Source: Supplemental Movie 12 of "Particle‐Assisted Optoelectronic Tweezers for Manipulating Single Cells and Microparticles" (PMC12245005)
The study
The authors use optoelectronic tweezers (OET), in which a projected light pattern on a photoconductive chip under an AC voltage creates a local non-uniform electric field. They test whether a silver-coated silica (Ag-SiO2) microsphere, controlled by the light spot, can serve as an intermediary for handling a single cell without aiming the light at the cell.

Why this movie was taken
It is a single-cell manipulation test. One 293T cell in low-conductivity sucrose buffer is filmed with an Ag-SiO2 microsphere (about 20 µm) and a projected light spot, which the operator moves by hand. Imaging is grey-scale through a 10× objective, single panel, with no fluorescent marker; bright white areas are the projected light. A coloured line overlaid on the image is the tracked cell path, blue at the start and red at the end. Scale bar 50 µm. The label x2.5 presumably indicates playback speed; no clock is printed. The exact voltage and frequency for this movie are not stated.

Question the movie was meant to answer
How does the cell move relative to the microsphere and light spot as these are steered, and can its path and direction be controlled?

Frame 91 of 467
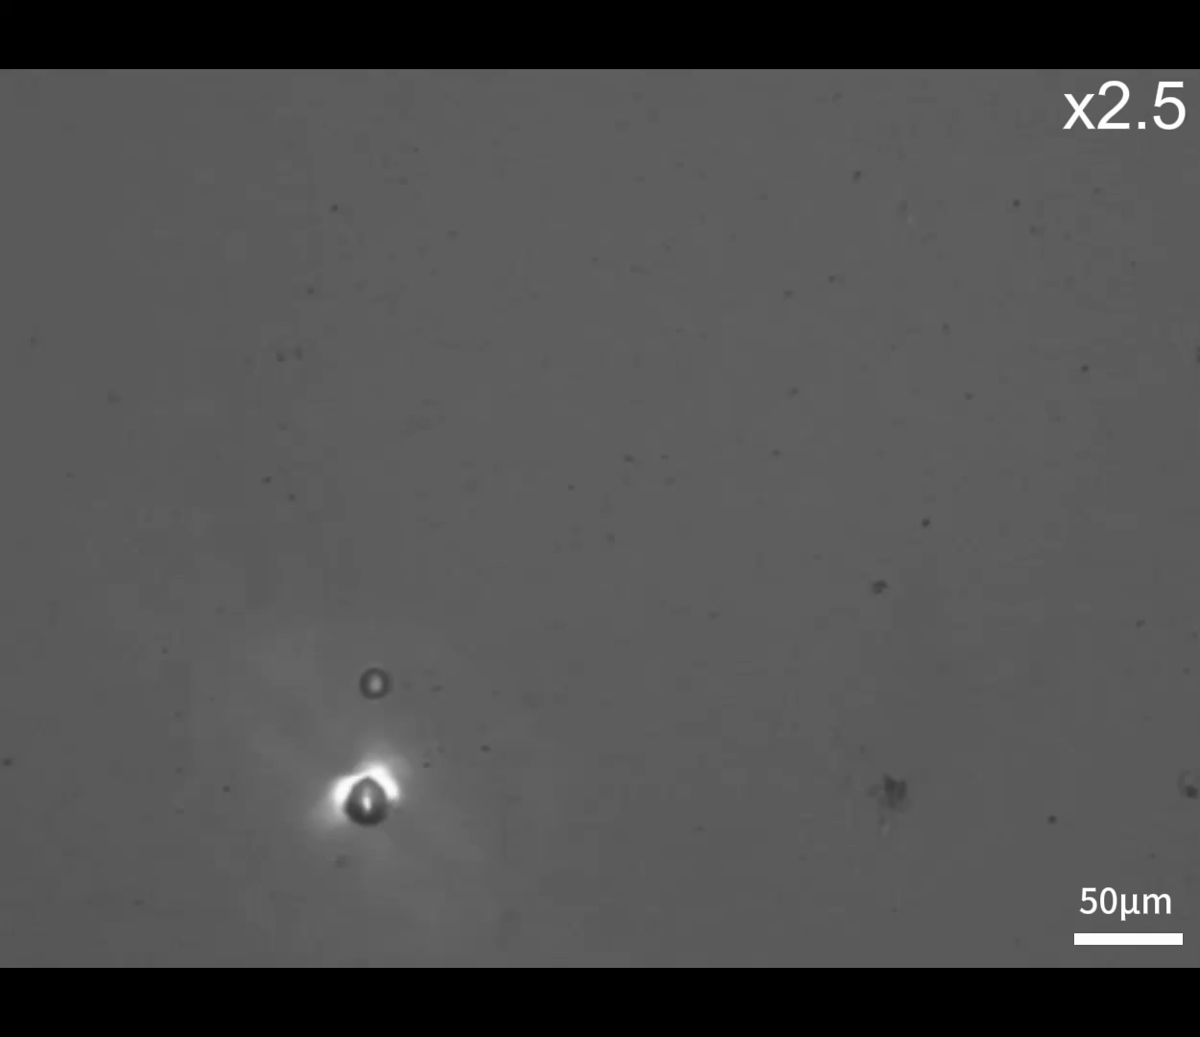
A single 293T cell, a human embryonic kidney line that normally grows attached, is suspended here in sucrose buffer, which balances osmotic pressure while carrying few ions. Out of contact with a substrate, the cell rounds up under cortical tension; I take it to be the smooth ring about 14 µm across. The darker body about 20 µm wide, against the projected light, fits the Ag-SiO2 microsphere.

The title card gives 10 Vpp at 250 kHz. An intact membrane is a thin insulator around salty, conductive cytoplasm: at low frequency it screens the cytoplasm and the cell avoids strong field, while at higher frequency the field crosses it and the cell is drawn in. In the paper's Movie 10, at the same nominal settings, light alone draws a 293T cell in, so positive dielectrophoresis is expected here too. Silver-coated spheres are also drawn to light on such chips (PMC5013433). The test is whether steering the sphere can direct this passive cell.

For now, the cell lies free, about 40 µm from the sphere's edge, with the light on the sphere's cell-facing side. Its round, sharp outline shows no blebbing or obvious swelling, although that does not prove viability. No track is drawn yet, and one frame cannot reveal whether the cell is already being pulled, pushed or left alone.

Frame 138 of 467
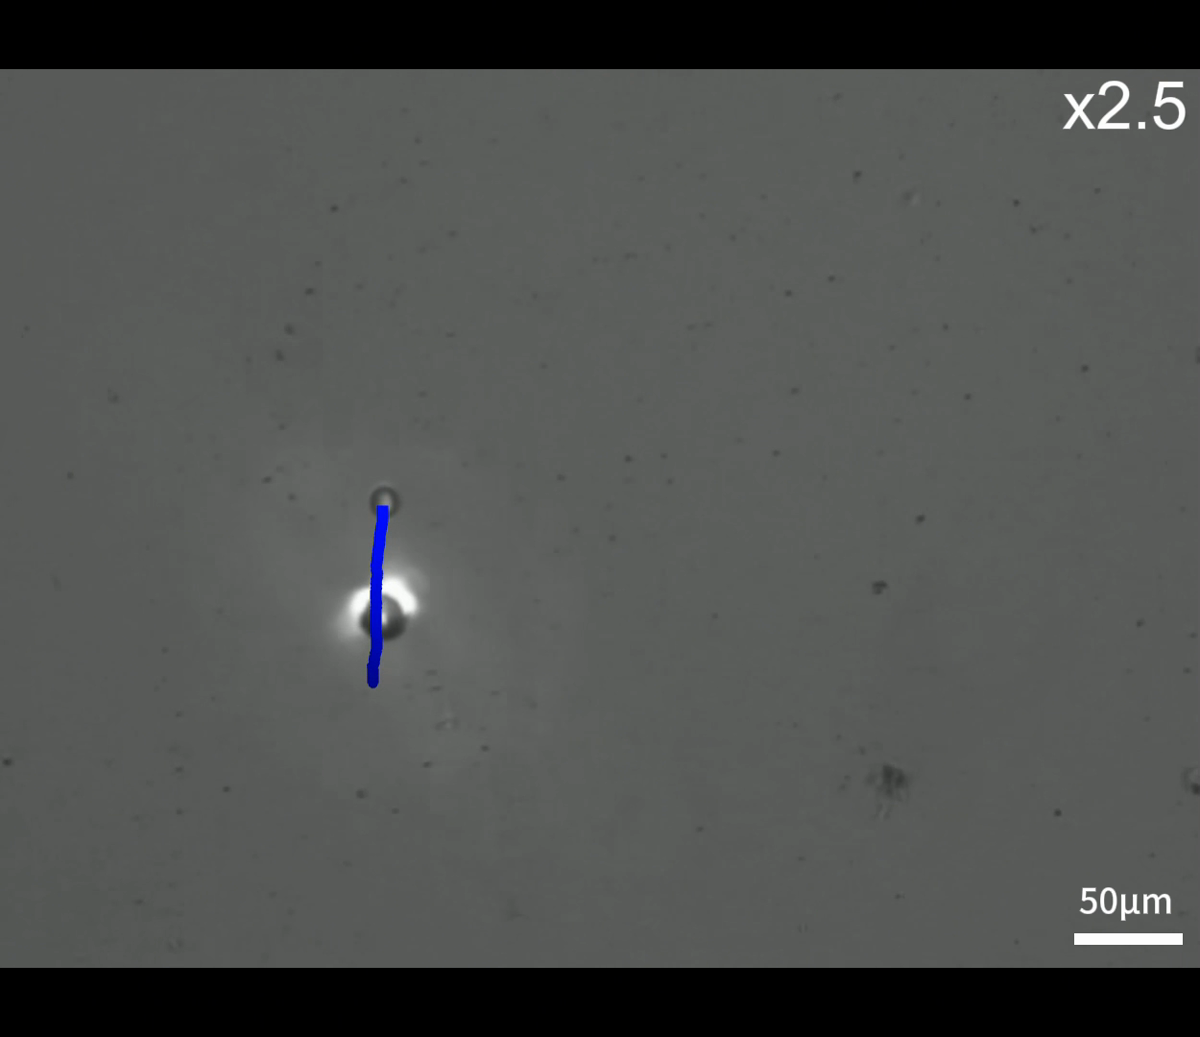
The cell is being driven ahead of the microsphere without touching it. It drifts away while the sphere is still at rest, widening the centre-to-centre distance from about 57 to 71 µm. Once the sphere advances behind its light crescent, that distance shrinks to 56–58 µm and the cell more than doubles its pace to match. Cell and sphere each travel roughly 85 µm, both veering slightly to the same side near the end.

This excludes pushing by contact and argues against attraction. Nor does light explain it by repelling the cell: in the paper's Movie 10, at the same nominal 10 Vpp and 250 kHz, light alone attracts a 293T cell, whereas a lit Ag-SiO2 sphere repels it. Calculations show that bodies polarised in the same sense and lying side by side across a field repel each other (PMC6190311). Cell and sphere are probably both more polarisable than the buffer, so the sphere weakens the field beside it and the cell moves out of that zone. Local field-driven flow across the nearly 40 µm of fluid could add to the push.

Cell crawling is far too slow to explain this, and the cell keeps its round outline, consistent with passive transport.

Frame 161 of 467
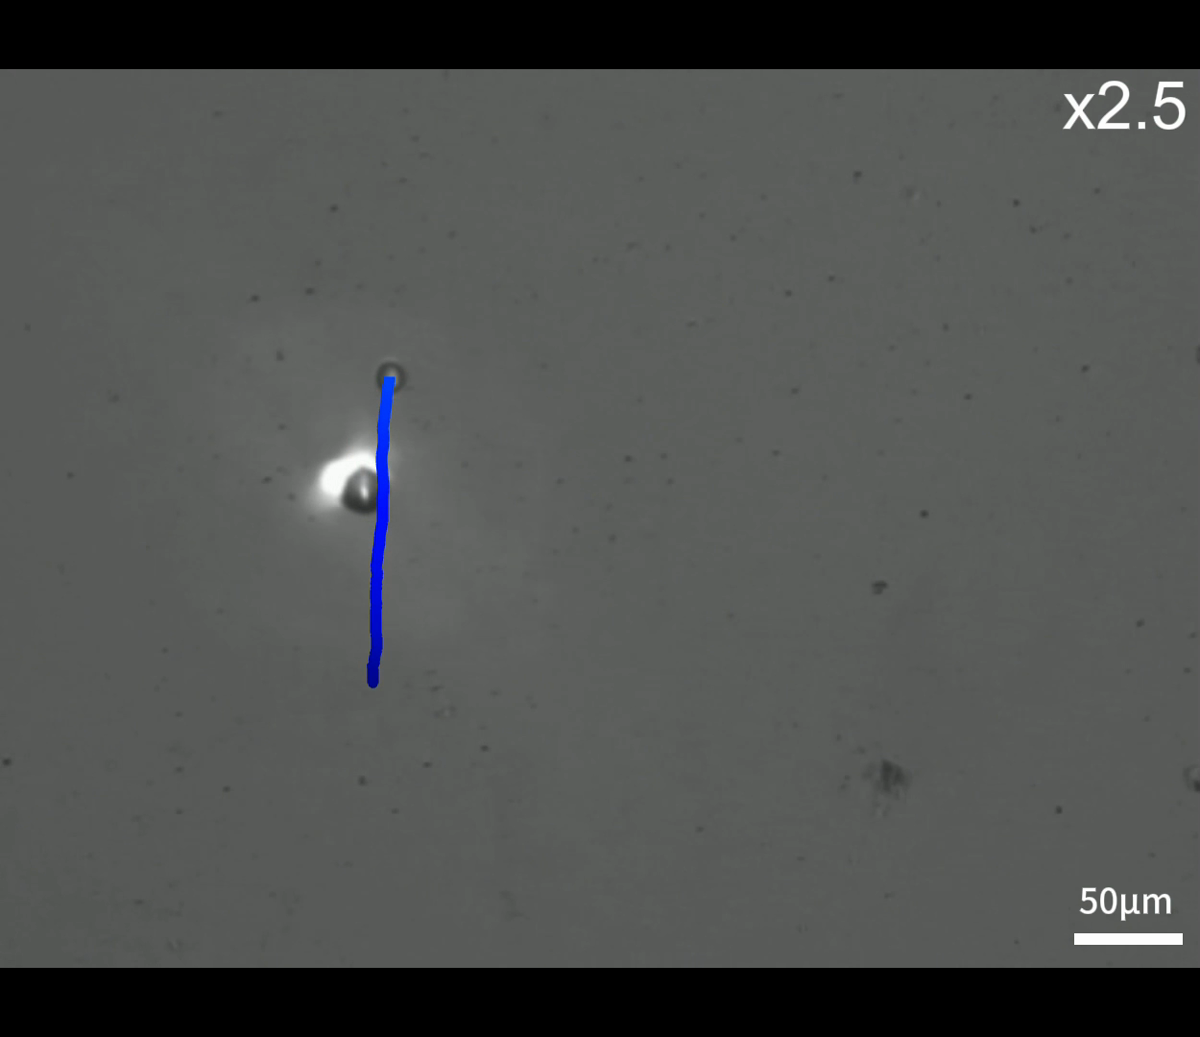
The cell keeps moving ahead of the sphere without contact for another 57 µm or so, and the sphere covers a similar distance. Their centre-to-centre distance stays at 53–58 µm, as expected if a repulsion that weakens with distance balances fluid drag.

The sphere advances unevenly, and the cell smooths this out. While the sphere slows and the light spreads ahead of it, the cell drifts on at a gap of 57–58 µm. The sphere then surges, the gap closes to about 54 µm, and the cell reaches its fastest pace. Inertia is negligible at this scale, so a force or flow acts throughout, probably the repulsion between cell and sphere polarised in the same sense.

Late on, the sphere shifts about 9 µm sideways while the cell edges 3–4 µm the other way. Through this shift the cell's heading lies within about 1° of the line from the sphere but up to 10° from the line from the visible light. That makes the sphere the better candidate for the centre of the push, although the deflection is small. The cell remains round.

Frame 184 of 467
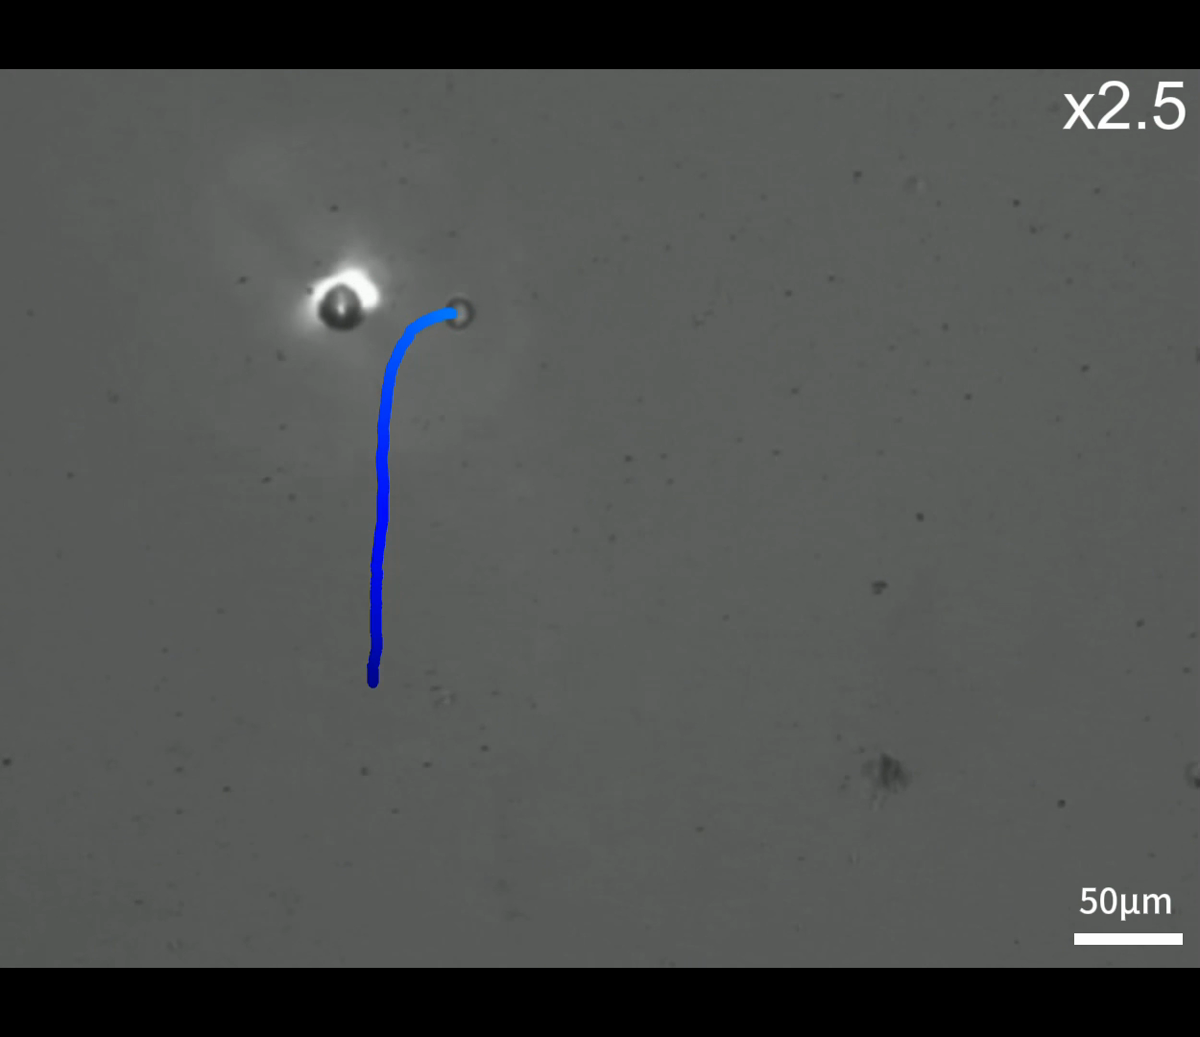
The cell now turns sideways, because the operator has moved the sphere from behind it to beside it. The sphere travels about 86 µm, almost straight on, while the cell covers only about 44 µm along a curve bending through most of a right angle. At each stage the cell heads along the line pointing away from the sphere: slightly oblique at first, diagonal midway and nearly perpendicular to the sphere's travel by the end.

This strengthens the weak sideways hint noted earlier. A cell dragged in the sphere's wake should follow the sphere's direction, so a centrally directed repulsion fits better, probably between the dipoles induced in cell and sphere, although outward field-driven flow remains possible. The separation stays at 53–57 µm, so the cell is still never touched. The light stays against the sphere's leading side. In most of the turn the cell's heading fits the line from the sphere better than that from the light, although midway the light's line fits briefly. Steering therefore works by choosing the side from which the passive, still-round cell is repelled.

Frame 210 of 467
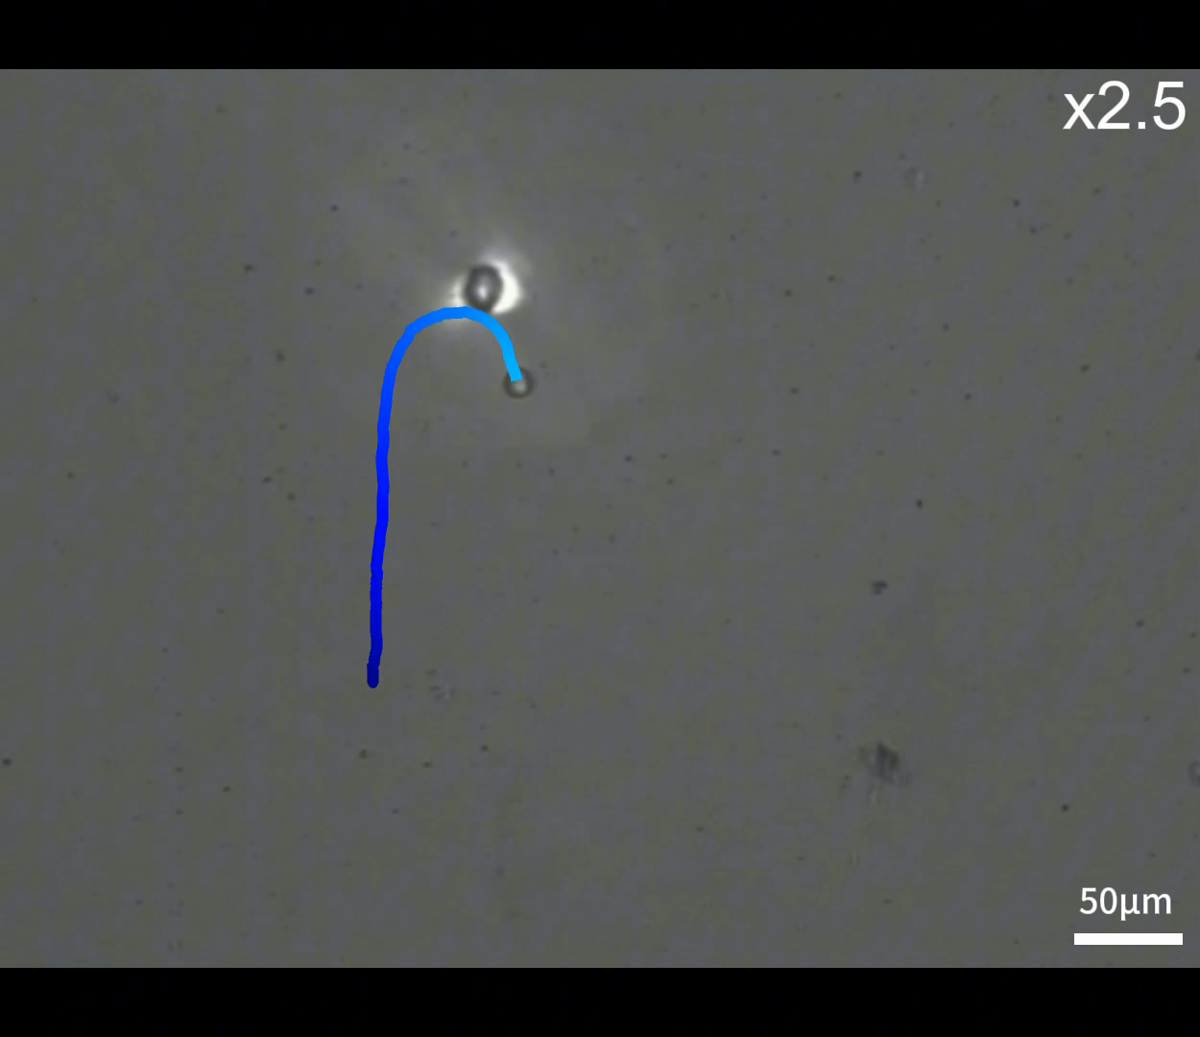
The cell is now sent back roughly opposite to its original run, completing a U-turn, because the operator has swung the sphere around its outside. The sphere covers about 90 µm and the cell only about 48 µm on a tighter curve. The cell's heading rotates with the line pointing away from the sphere, again fitting a centrally directed repulsion.

The cell also moves roughly half again as fast late in the turn, just as the sphere slows and their separation falls from about 55 to 47 µm. Its speed therefore follows proximity rather than sphere speed, which argues against drag in a wake. It fits repulsion between induced dipoles, which falls steeply with distance; outward field-driven flow could show a similar trend.

For most of the turn the light crescent sits well off the sphere–cell line. The cell heads within about 8° of the line from the sphere but 10–16° off the line from the light, so the sphere is the better centre for the push. The light's role is then to carry and polarise the sphere. The cell remains untouched, with about 30 µm of fluid between surfaces, and still round.

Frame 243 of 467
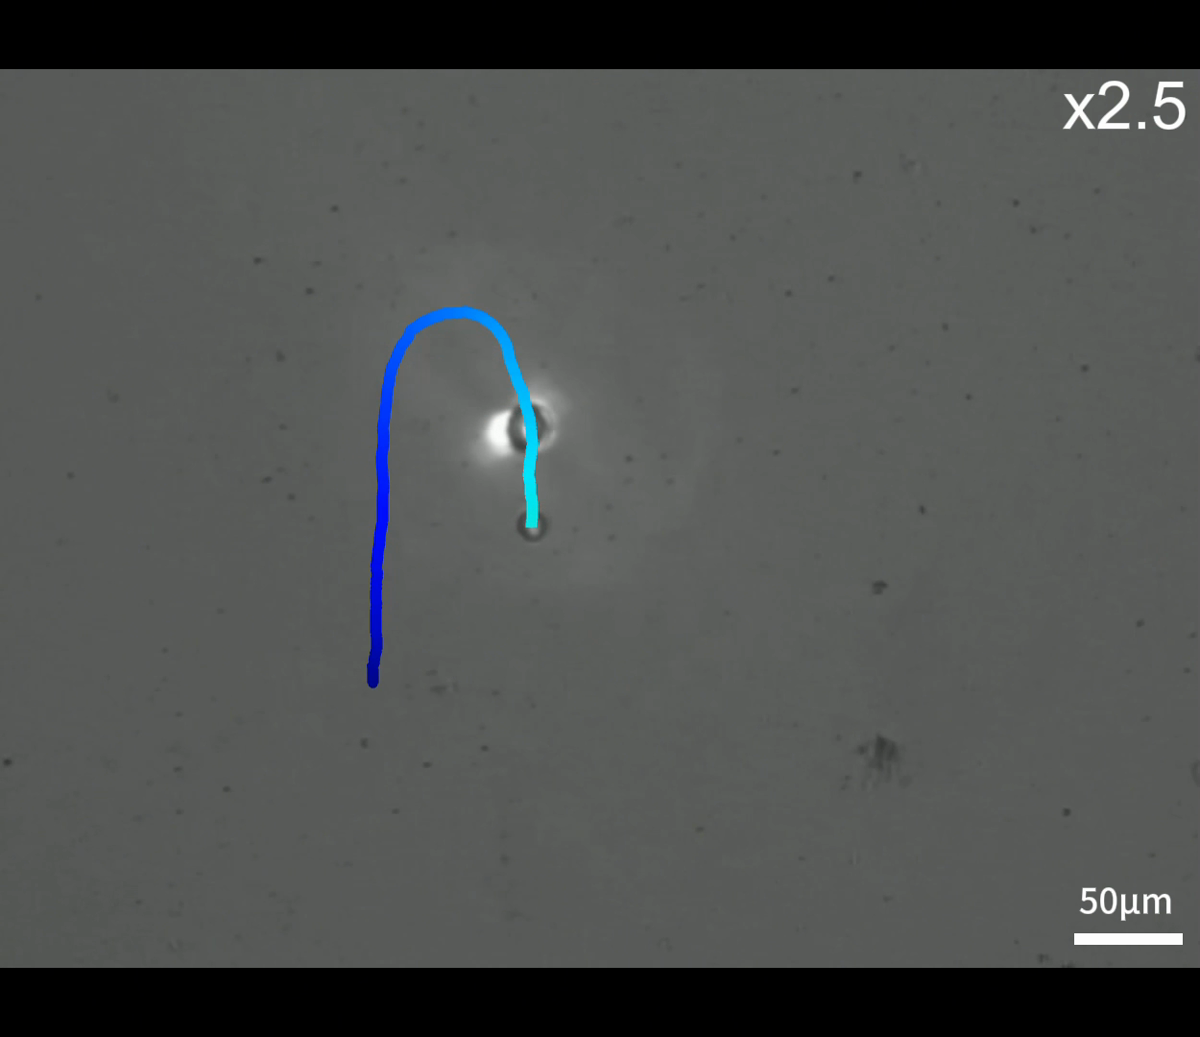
The cell has settled into a steady run back alongside its outward path, with the microsphere directly behind it. Each advances about 67 µm, and the centre-to-centre distance stays near 45–48 µm. The closer spacing reached late in the turn thus persists along with the faster pace, as expected if repulsion at that distance balances viscous drag. Fluid displaced by a sphere this size should move well below the sphere's own speed at such a gap, so a cell matching it needs an extra drive, probably repulsion between the dipoles induced in cell and sphere, with outward field-driven flow possible.

The light also becomes easier to separate. Its brightest part switches from one flank of the sphere to the other; the sphere first shifts outward and then slightly back, apparently following it. The cell first travels obliquely and then nearly straight, staying within about 2° of the line away from the sphere, whereas the line away from the light misses by 9–14°, first on one side and then on the other. Light therefore steers the sphere, and the sphere sets the cell's direction. The cell remains round and untouched.

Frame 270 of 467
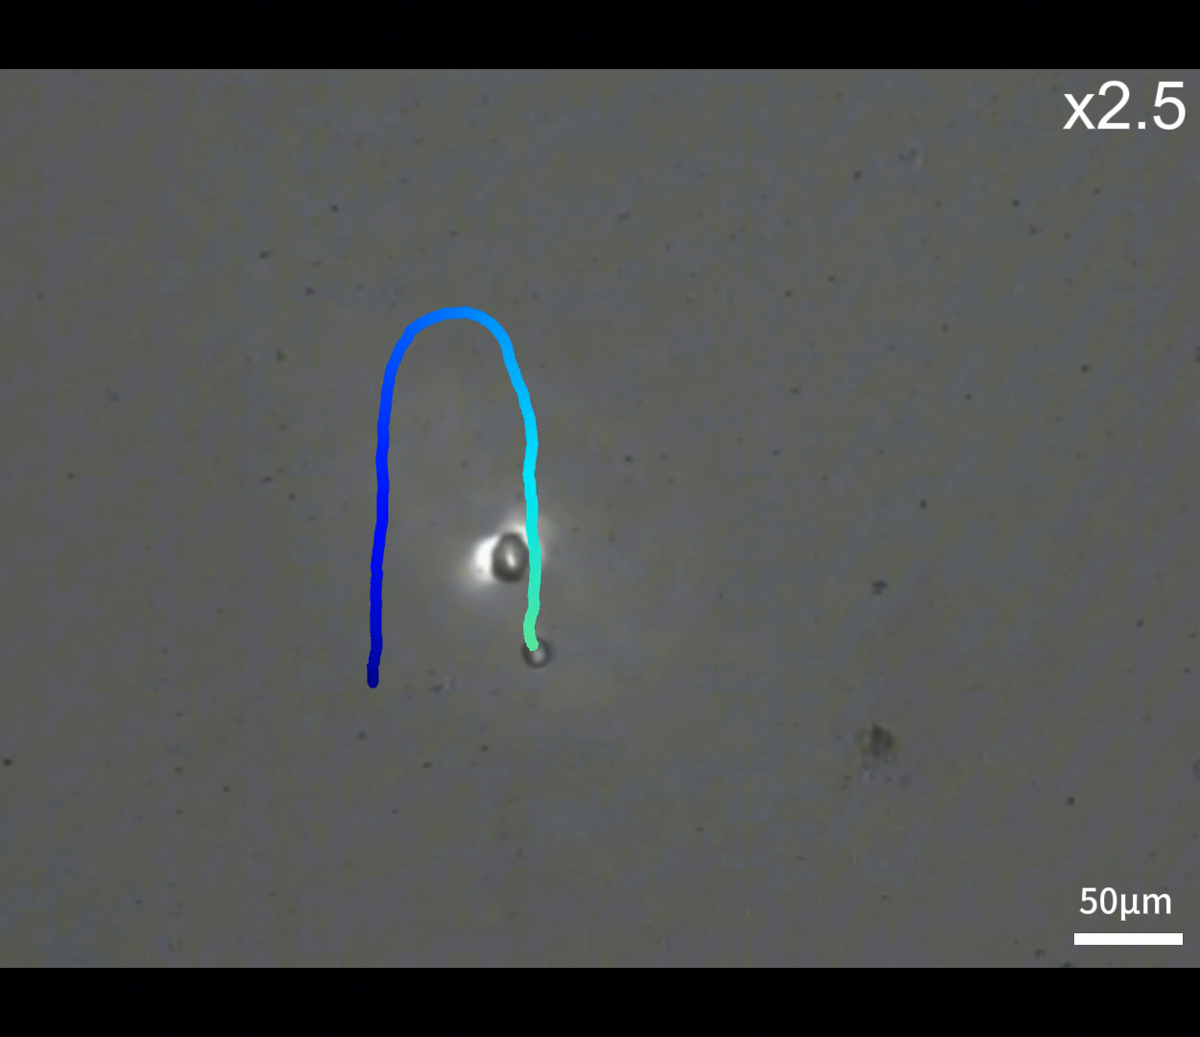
The cell is still being driven straight ahead of the microsphere, and the operator now starts shifting the sphere sideways to turn it. Cell and sphere each advance about 60 µm at a separation of 43–46 µm. When the sphere moves about 9 µm outward, the cell edges 2–3 µm inward; when the sphere crosses back about 14 µm, the cell reverses and edges outward. These deflections are near the measurement limit, but the reversal repeats the earlier hint and fits a push along the line away from the sphere. Repulsion between the dipoles induced in cell and sphere remains the likeliest drive, with outward field-driven flow possible.

Late on, the cell slows by about a third with little measurable change in separation, while the sphere moves largely sideways. Proximity alone may therefore not set the cell's speed as neatly as I suggested; a small gap change under a steep force, or weaker polarisation of the sphere, could explain it.

The light sits mainly at the sphere's flanks and rear, so the push does not require a bright spot between them. The cell remains round and untouched.

